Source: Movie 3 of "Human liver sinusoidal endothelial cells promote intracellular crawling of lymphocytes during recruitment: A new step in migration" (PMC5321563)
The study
The authors grow primary human hepatic sinusoidal endothelial cells (HSECs) as monolayers, perfuse human lymphocytes over them at low shear stress, and use confocal microscopy to study how lymphocytes migrate across the endothelium and how cytokine treatment affects this.

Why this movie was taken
It is a live recording of lymphocytes on HSECs stimulated with TNFα and IFNγ (10 ng/mL each, 24 h in the methods), to compare with TNFα alone. Green is CellTracker CMFDA, a dye filling the HSEC cytoplasm; blue is CellTracker Violet BMQC, prelabelling the lymphocytes. Lymphocytes are perfused continuously at 0.05 Pa. Single panel, two colours merged, 63x objective, 30 frames. Frame interval, total duration and scale are not given for this movie; no clock or scale bar is visible.

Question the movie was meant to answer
How do the lymphocytes move relative to the endothelial cells under flow, and does the green endothelial signal change where they are?

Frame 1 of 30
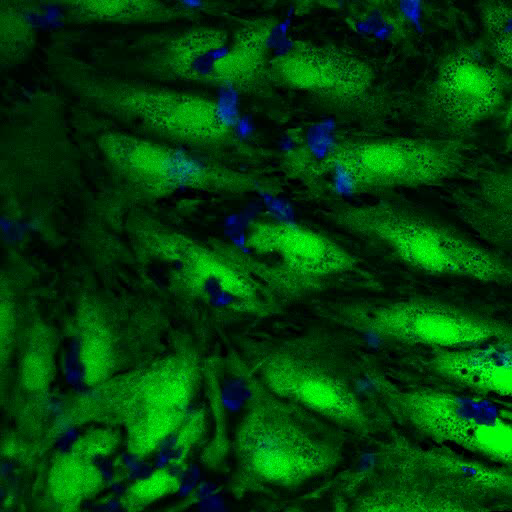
Human hepatic sinusoidal endothelial cells form the monolayer here, standing in for the thin lining of the liver's low-flow capillaries, and lymphocytes have already settled on or in it. In the liver, endothelial chemokines such as CXCL9–11 are known to activate lymphocytes, whose integrins then hold ICAM-1 and VCAM-1 [PMC6681381]. Arrested lymphocytes then crawl and may cross at junctions or through the endothelial cell body. The experiment asks which path they take, and whether they enter the endothelial cytoplasm.

CMFDA is strongest in an oval in each cell, probably the nucleus, and in the thick cytoplasm around it, and fades into the thin margins; small dye-free spots there are probably vacuoles or lipid droplets. Many lymphocytes are irregular or drawn out rather than round, suggesting that they are adherent and polarised. Several lie along endothelial borders. Others coincide with sharp losses of CMFDA, as in the notch beside one nucleus in the close-up, so these lymphocytes appear to displace cytoplasm at this depth, by indenting the cell, passing beneath it or sitting inside it. A few overlap CMFDA without a gap, probably lying mostly above or below the optical plane. One frame cannot separate these positions or show movement.

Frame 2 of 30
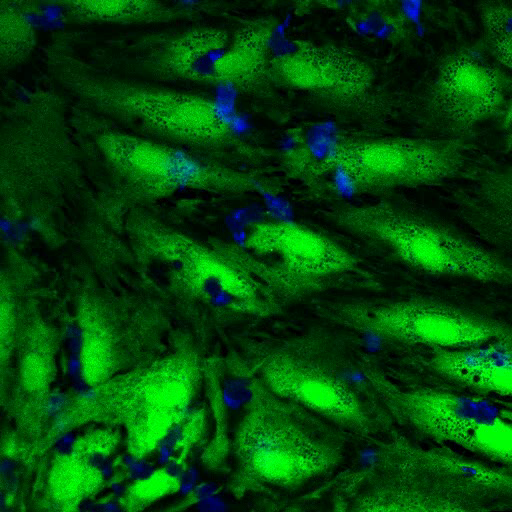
The lymphocytes stay attached under flow and mostly change shape in place, as integrin-anchored, actin-driven cells would, while the endothelial cells hold their positions. In the close-up, the lymphocyte wedged between two endothelial cells becomes longer and narrower along one cell's flank. It is probably extending along the border, although a small focus shift could also bring more of it into view. Its path follows the neighbouring cell's edge, but this does not show that it has crossed the junction.

The lymphocyte in the notch beside an endothelial nucleus barely moves, and its CMFDA-poor pocket keeps nearly the same outline. That persistence supports real displacement of cytoplasm, but still does not tell indentation from passage beneath or inside the cell. CMFDA also brightens across several endothelial cells in the same region, including away from lymphocytes. A slight change in focus explains this better than a local endothelial response.

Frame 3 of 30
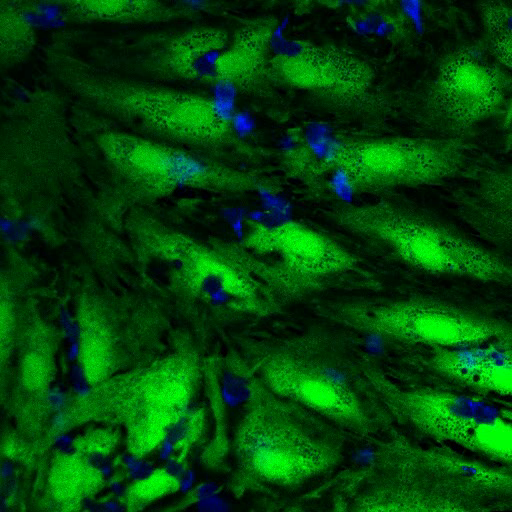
The lymphocytes are crawling as well as changing shape, each in its own direction, while the endothelial cells hold still. That fits integrin-anchored, actin-driven motility better than drag by the flow. The lymphocyte wedged along the endothelial border pushes a thin, tapering process further between the two cells, while its other end stays near the same corner. Nearby endothelial outlines and texture barely change, so real extension along the border is now more likely than the focus shift considered earlier, though two lymphocytes lying end to end could look similar.

Elsewhere, one lymphocyte shifts onto the thick perinuclear part of an endothelial cell, and another spreads along the opposite direction over a different cell. Both overlap CMFDA without a clear gap, so they probably lie mostly above or below this plane. The notch beside the endothelial nucleus persists with its lymphocyte. CMFDA shows no new local loss or enrichment that would establish entry into an endothelial cell.

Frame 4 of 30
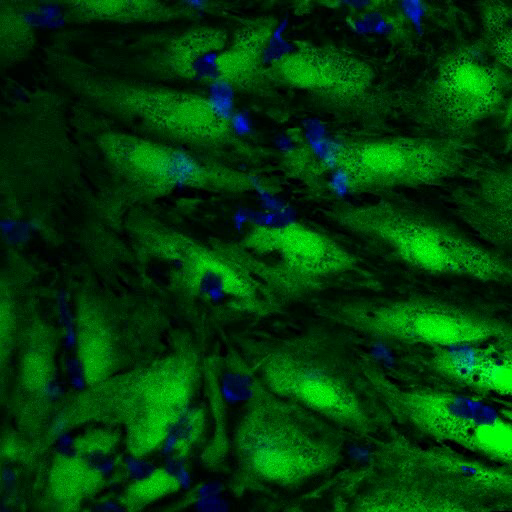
The lymphocytes keep remodelling along endothelial borders, using the thin margins as tracks. The one between the two upright endothelial cells advances its fine tip again while its broader end stays at the same corner, so it stretches into a long strand. Leading-edge actin growth outpacing release of rear integrin adhesions would explain this, though two cells end to end remain possible. The CMFDA-poor strip it occupies extends beyond it, so it is probably following an existing thin margin or gap rather than displacing thick cytoplasm.

Near the centre, neighbouring lymphocytes reshape into an elongated group against one endothelial flank, and another near the top changes from bent to wedge-shaped between two cells. Their differing directions again argue against simple drag by flow. The lymphocyte beside the endothelial nucleus changes from two-lobed to blocky, and its CMFDA-poor notch broadens around it, so it is probably pushing further into the thick cytoplasm. CMFDA dims broadly in the close-up, including away from lymphocytes, suggesting a focus change, not a local endothelial response. No crossing is established.

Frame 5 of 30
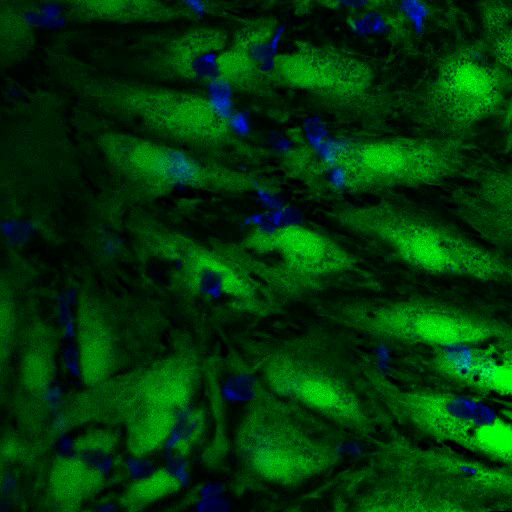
The lymphocytes are now moving their bodies as well as their tips. In the strand between the two upright endothelial cells, the leading end thickens without advancing much, while the broad end pulls away from the corner it had held. Rear integrin adhesions are probably letting go, with actomyosin contraction drawing the body forward along the border. This favours one crawling cell, without excluding two in line. The group near the centre also slides along its endothelial flank as its trailing end shortens.

Near the top, the wedge-shaped lymphocyte narrows to a thin process and sends a dimmer lobe over or into the neighbouring endothelial cell's edge. CMFDA appears weaker under that lobe, a local loss that could mean the lymphocyte is indenting or pushing beneath the margin; whether it persists will matter. The lymphocyte beside the endothelial nucleus stays in its notch, which keeps its recent widening, so the bright CMFDA beyond it is now only a narrow bridge. A faint new lymphocyte signal in the left-centre probably marks a cell entering the optical plane, from either side. No crossing is established.

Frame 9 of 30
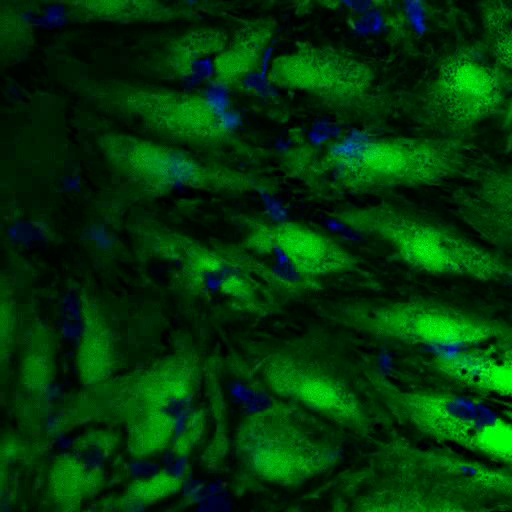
Lymphocytes now move into and across the thick, dye-filled bodies of endothelial cells, not only along their borders. The central group separates into at least three cells. One pushes a lobe into the endothelial flank, squeezes past the nucleus in a sharp CMFDA-free channel, and reaches the opposite side, while CMFDA returns along most of the path behind it. Actin-driven protrusion probably displaces the cytoplasm, which flows back as the lymphocyte passes. Such reversible displacement fits a route inside the endothelial cell, but one plane cannot exclude tunnelling beneath it or deep indentation from above.

The long-resident lymphocyte in the notch sends an arm across the perinuclear CMFDA, splitting it into two lobes. In the large lower-left cell, a lymphocyte that climbed one flank pushes in beside the nucleus, first as a round pocket and then as a star with short arms. Near the top, CMFDA refills where the dimmer lobe had lain, so that loss was also reversible. Between the upright cells, the strand contracts into one compact body as its rear is drawn in, which suits one cell but does not exclude two.

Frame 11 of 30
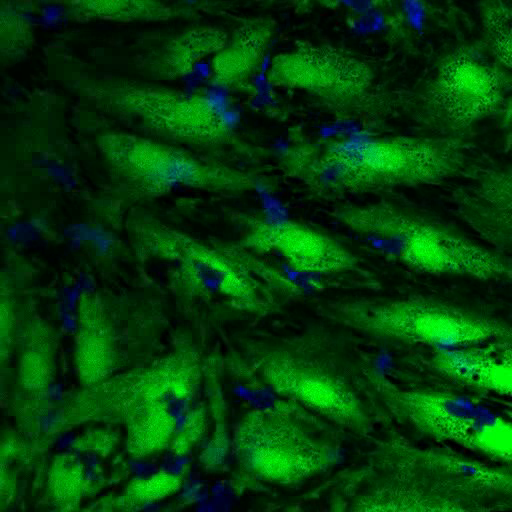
Another lymphocyte enters the thick part of an endothelial cell. It leaves the border to the right of the central nucleus and advances steadily into the neighbouring cell until its broad front abuts that cell's nucleus. CMFDA is sharply excluded where it lies, while the nuclear region stays put, so actin-driven protrusion is probably parting soft cytoplasm around a stiffer obstacle. The lymphocyte that had channelled past the central nucleus now slips out along the lower margin, leaving a thin CMFDA rim beside it and a pocket that has only partly refilled.

In the cell whose perinuclear dye was split, the lymphocyte draws in its arm and CMFDA rejoins the two lobes along one side. The split was therefore local displacement, not lasting damage. This near-enclosure is compatible with an intracellular position, but tunnelling beneath or deep indentation would look similar in one plane.

Between the upright cells, the compact lymphocyte extends again and curves around one cell's end. These differing headings still favour active crawling over drag.

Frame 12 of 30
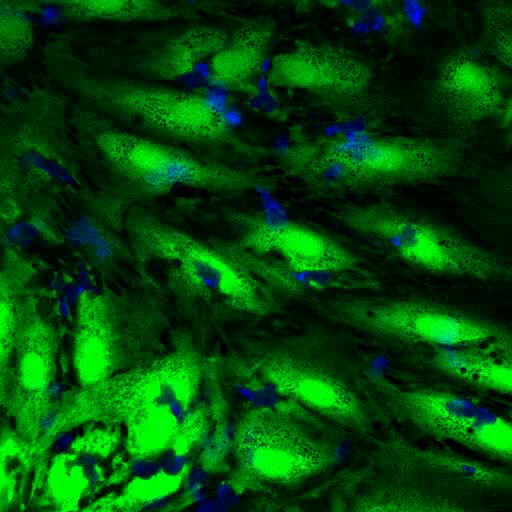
Lymphocytes keep working through the thick endothelial cell bodies, and the cytoplasm closes behind them. The one whose front had met a nucleus to the right of the central cell does not stop there. It slides along the nuclear flank, its body becomes compact, and CMFDA refills much of the pocket it left. The nucleus stays put, which supports a lymphocyte steering around a stiff obstacle, probably by redirecting actin protrusion.

Just left of the central cell, the long-resident notch lymphocyte has moved deeper and now has a CMFDA border along both long sides, closer to full enclosure. Below the central nucleus, the exiting lymphocyte flattens into a slot between thin CMFDA strips. Between the upright cells, the lymphocyte draws up and branches around one cell's tip, perhaps probing several paths.

Farther right, a lymphocyte overlaps a nuclear region without displacing CMFDA, so it probably lies above or below. CMFDA brightens and sharpens across the lower-left cells while it dims at the upper right, likely from refocusing, which could also exaggerate the apparent enclosure.

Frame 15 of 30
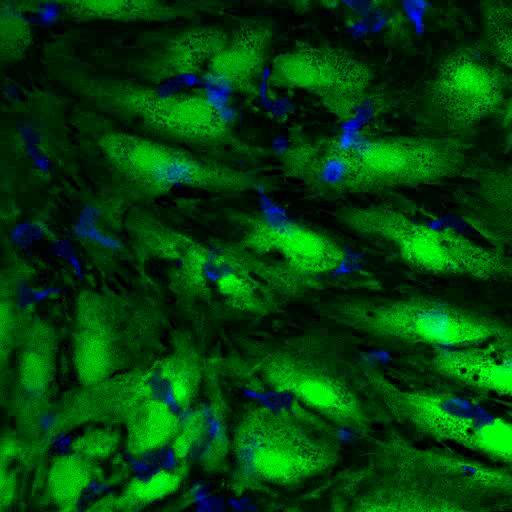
Lymphocytes are now leaving endothelial cell bodies as well as entering them, and the cytoplasm recovers each time. The one sliding along the nucleus to the right of the central cell climbs to that cell's upper flank and stretches along its border, while CMFDA refills its former pocket beside the nucleus. The lymphocyte below the central nucleus reaches that cell's tip. Passage with little lasting disruption fits a transcellular route, but passage above or beneath remains possible.

Left of the central cell, the nearly enclosed notch lymphocyte reshapes across the cell's width against the nuclear end, where the bright CMFDA oval becomes shorter and rounder. In the large lower-left cell, the star-shaped lymphocyte extends arms into perinuclear cytoplasm, then withdraws some, with CMFDA returning, suggesting reversible actin-driven probing.

Above the upright cells, the branched mass separates into two bodies on diverging paths. Each is about the size of a whole lymphocyte, so at least two cells have shared this border track. The abrupt CMFDA dimming across the lower left, including nuclei, suggests refocusing, not dye loss.

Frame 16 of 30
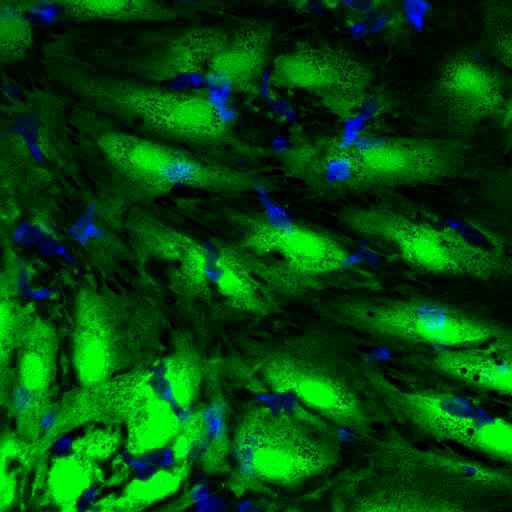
Lymphocytes keep threading through and out of the endothelial cell bodies, by stretching and contracting rather than drifting together. Left of the central cell, the former notch lymphocyte, pressed against the nuclear end, lengthens into a narrow, CMFDA-poor slot that now reaches the border opposite the notch, with dye-filled cytoplasm on both sides. An actin-driven front probably parts the cytoplasm while the stiffer nucleus holds it to one side. The lymphocyte at the central cell's tip moves mostly into the dim margin beyond, and the one on the upper flank of the cell to its right slides further along that border.

In the large lower-left cell, the lymphocyte that had been probing draws in its arms and stretches toward the upper border, as CMFDA fills in along its flank, again showing reversible displacement. Farther left, one lymphocyte becomes star-shaped and another bends into a hook, probably probing for direction.

CMFDA rebounds sharply across the lower-left cells, nuclei included, so the earlier dimming was not dye loss; a focus change explains both better than an endothelial response. Inside, above or beneath remains unresolved.

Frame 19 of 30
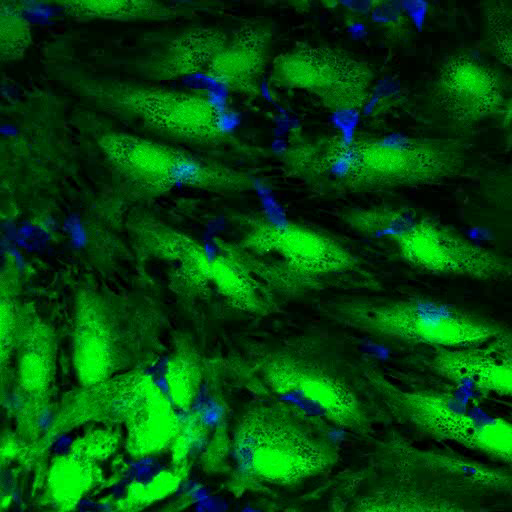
Lymphocytes now pass right across endothelial cell bodies, and one goes from one cell to the next. Left of the central cell, the lymphocyte that began in the notch on one flank emerges at the opposite border, so it has traversed the cell's thick part rather than backing out. CMFDA along its path recovers from about a quarter to two-thirds of the cell's bright level within three frames, and the bright nuclear oval lengthens again. Endothelial cytoplasm, and probably the nucleus, had been displaced reversibly.

The lymphocyte that had reached the central cell's tip crosses the dim margin and pushes into the thick body of the cell to its right, opening a CMFDA-poor pocket beside the nucleus. Below the central cell, a spiky border lymphocyte wedges against the end of another nucleus, then flattens along its flank, which looks pressed in. Probably actin protrusion parts the cytoplasm while the nucleus yields only slightly. In the large lower-left cell, a lymphocyte reaches the upper border, its cleft dividing the bright dye into two lobes. At lower right, one lymphocyte extends an arm toward the neighbouring cell.

Traverse followed by refilling is consistent with intracellular crawling, but this single plane cannot exclude tunnelling beneath or indentation from above.

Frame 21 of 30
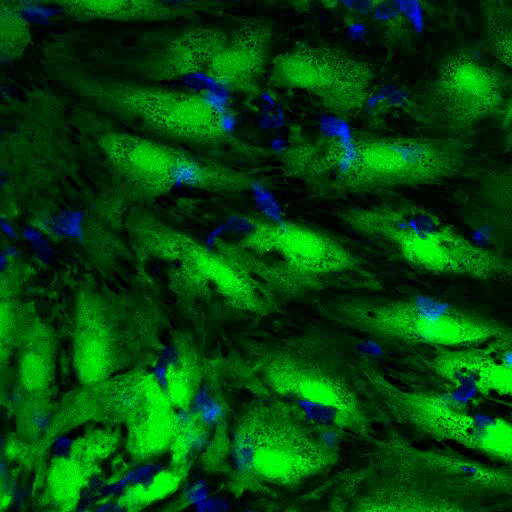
Lymphocytes leave the endothelial cells they have crossed, and the cytoplasm closes behind them. Left of the central cell, the lymphocyte completes its exit on the side opposite its entry, swinging its body toward the central cell while a thin tail trails. CMFDA fills its former slot and the nuclear end looks smooth again; only a small dark notch remains on the flank where it first lay.

In the cell to the right, the lymphocyte draws in its trailing arm and gathers in a ragged CMFDA-poor pocket along the nucleus. Below, the one pressed against another nucleus slides along its flank and shortens as its rear process retracts. Both suggest an actin-driven front, actomyosin pulling up the rear, and a nucleus acting as a guide.

By contrast, an upper-right lymphocyte slides along a nucleus with no clear CMFDA loss, so it probably lies above or below this plane.

In the large lower-left cell, the lymphocyte moves on toward the upper border and the two parts of the same endothelial cell begin to rejoin below it, so it too has worked through one cell's body. The modest, broad CMFDA dimming, nuclei included, again suggests focus.

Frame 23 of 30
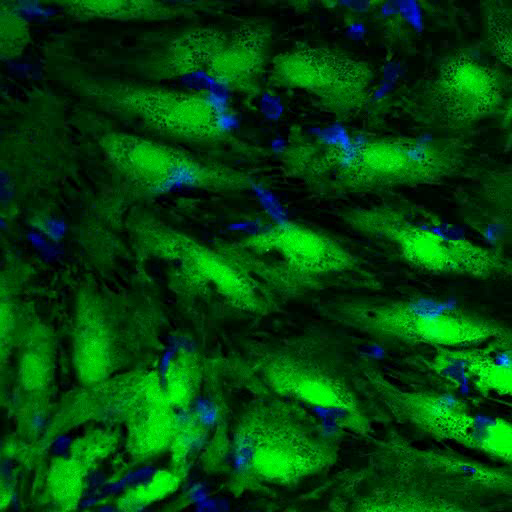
Lymphocytes go on travelling through CMFDA-poor pockets in the endothelial cells. Endothelial brightness changes little, so these local changes are less likely to be focus effects.

In the cell to the right of the central one, the lymphocyte first stretches along the nuclear flank, then shifts its body forward to the far shoulder, trailing a thin tail. CMFDA refills part of the pocket behind it. That order fits actin-driven extension followed by rear contraction. At lower right, another lymphocyte extends into dye-rich cytoplasm, then moves its body in, leaving a tail behind and a thin CMFDA rim along one side. This is a fresh near-enclosure, compatible with intracellular entry, though tunnelling beneath or indentation could look alike.

Below the central cell, the lymphocyte flattened against a nucleus becomes Y-shaped and turns a process away from it, probably redirecting. By contrast, one beside a neighbouring nucleus spreads along the flank without CMFDA loss, so it probably lies above or below this plane.

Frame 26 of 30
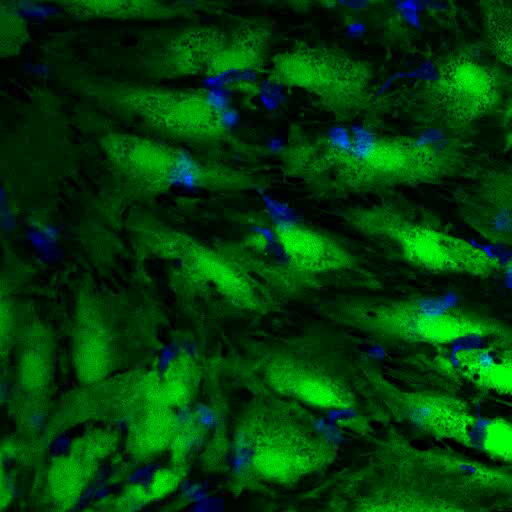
Lymphocytes move in and out of the endothelial cells' thick regions again, and the one that crossed the cell to the left now pushes into the central cell. Its front curves into that cell's left end, then its body follows beside the nucleus, opening a CMFDA-poor channel that separates the end from the nuclear region. Having crossed one endothelial cell, it enters the next almost at once, the pattern described as intracellular crawling in these cells [PMC6681381].

In the cell to the right, the lymphocyte on the far shoulder slides out along the margin and CMFDA refills its pocket. Below the central cell, the Y-shaped lymphocyte slides off the nucleus, whose pressed flank smooths, and lodges in a cleft that cuts off that cell's tip. The nuclear deformation was therefore largely elastic. At lower right, the nearly enclosed lymphocyte moves into an arc along the upper border, so its entry was brief.

In the upper right, another lymphocyte crawls across a thin, dye-poor area toward a neighbour with a long tail, probably because rear adhesions release late; with so little CMFDA there, its depth cannot be read. CMFDA dims again across the lower left, nuclei included, probably from focus.

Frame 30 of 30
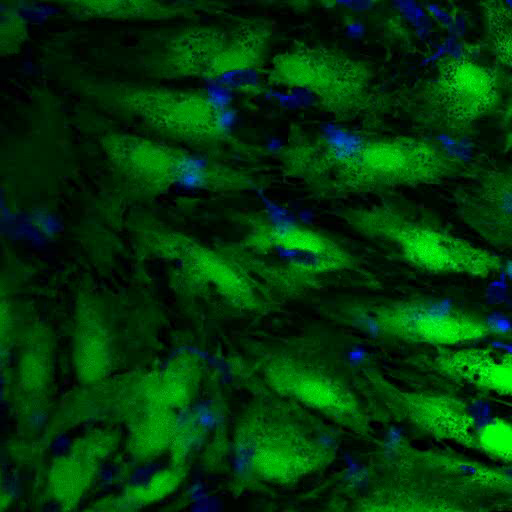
Lymphocytes still crawl through endothelial cells at the end of the movie, and the central cell again shows a clear passage. The lymphocyte in its left end uses the same gap beside the nucleus that an earlier lymphocyte passed, but instead of leaving by the lower margin it turns around the nucleus, pushing its front in first and then bringing its body along the lower flank. It finishes in a narrow slot with CMFDA on both sides, while dye rejoins the left end to the nuclear region behind it. Probably, actin protrusion parts soft cytoplasm, the nucleus steers, and the cytoplasm flows back.

At lower right, the arc-shaped lymphocyte slides away along the border between two cells. Another beside a bright nucleus draws upward, and its gap narrows below. The lymphocyte that had slid off a nucleus moves out along the neighbouring cell's margin, and the cleft it left at that cell's tip closes. At lower left, the lymphocyte that crossed the large cell stretches into a thin arc around its upper tip, while a small dark spot persists where it entered.

CMFDA is therefore displaced locally and reversibly where many lymphocytes pass, with only small residual pits and no visible lasting damage. This supports intracellular crawling, but only z-sections could exclude tunnelling beneath or deep indentation.

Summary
Human hepatic sinusoidal endothelial cells, treated with TNFα and IFNγ, hold lymphocytes under slow flow. In the liver, chemokines, ICAM-1 and VCAM-1 are known to support this arrest [PMC6681381]; this movie shows none of them. With no clock, times are frame numbers.

From frames 1–5, lymphocytes stay attached, change shape and creep along endothelial borders. By frame 9, one crosses the central endothelial cell in a CMFDA-free channel. The lymphocyte in the notch left of centre widens its pocket (frames 1–5), lies nearly enclosed at frame 12, and emerges at the opposite border by frame 19. It then enters the central cell by frame 26 and lies in a narrow slot below the nucleus at frame 30. Another works through the large lower-left cell, from one flank (frame 9) to the upper border (frame 19 onward).

Probably, actin protrusion opens each path, actomyosin draws up the rear, and endothelial cytoplasm flows back. The endothelial cells keep their positions, with only small dark pits left at two entry sites.

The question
Largely yes. Lymphocytes crawl on varied headings, follow borders and repeatedly enter and cross thick endothelial regions (frames 5–30), which argues against passive drag, although the flow direction is not shown. CMFDA does change where many lymphocytes lie. Along the left-of-centre path it falls to about one-sixth of that cell's bright level (frame 15) and regains two-thirds by frame 18. Other lymphocytes overlap CMFDA without clear loss. Broad brightness changes, as at frame 12, probably reflect focus.

In the paper's TNFα-alone recording, lymphocytes also move, but CMFDA is almost undisturbed. Over dye-rich cytoplasm, it falls by more than 40% in about a third of lymphocyte area here, against under 1% there. That fits an effect of IFNγ, but compares only one recording of each. Work from the same laboratory describes IFNγ-dependent lateral migration from one sinusoidal endothelial cell into the next [PMC6681381]. This movie supports such intracellular crawling, but one plane cannot exclude tunnelling beneath or deep indentation.

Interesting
1. Endothelial nuclei seem to steer lymphocytes. Fronts meet nuclei, then slide along them (frames 11–12), and one pressed nuclear flank smooths after the lymphocyte leaves (frames 19–26). In another endothelium, T cells mostly avoid crossing nuclei unless lamin A/C is reduced, and T cells beneath the layer also skirt nuclei [PMC4800500], so steering alone does not prove an inside position. Moderately sure, since CMFDA only outlines nuclei indirectly. Test here with a nuclear dye, z-stacks and lamin A/C knockdown.

2. Lymphocytes visit endothelial cells in series, and two use the same gap between the central cell's left end and its nucleus (frames 6–8 and 25–28), then part ways. A dark notch already lay at its lower end at frame 1, so a thin or softened region might be reused. The shared gap is clear, but preference for it is a guess from two passages. Test with longer tracking, membrane labels and comparison with random paths.

3. Some lymphocytes barely travel, such as the one beside a nucleus in the upper-left endothelial cell, overlapping CMFDA from frames 1 to 30, while neighbours roam. They could be a different subset, differently activated, or held on another surface. The contrast is clear, its cause unknown. Test by labelling subsets, z-imaging and blocking integrins or chemokine receptors.

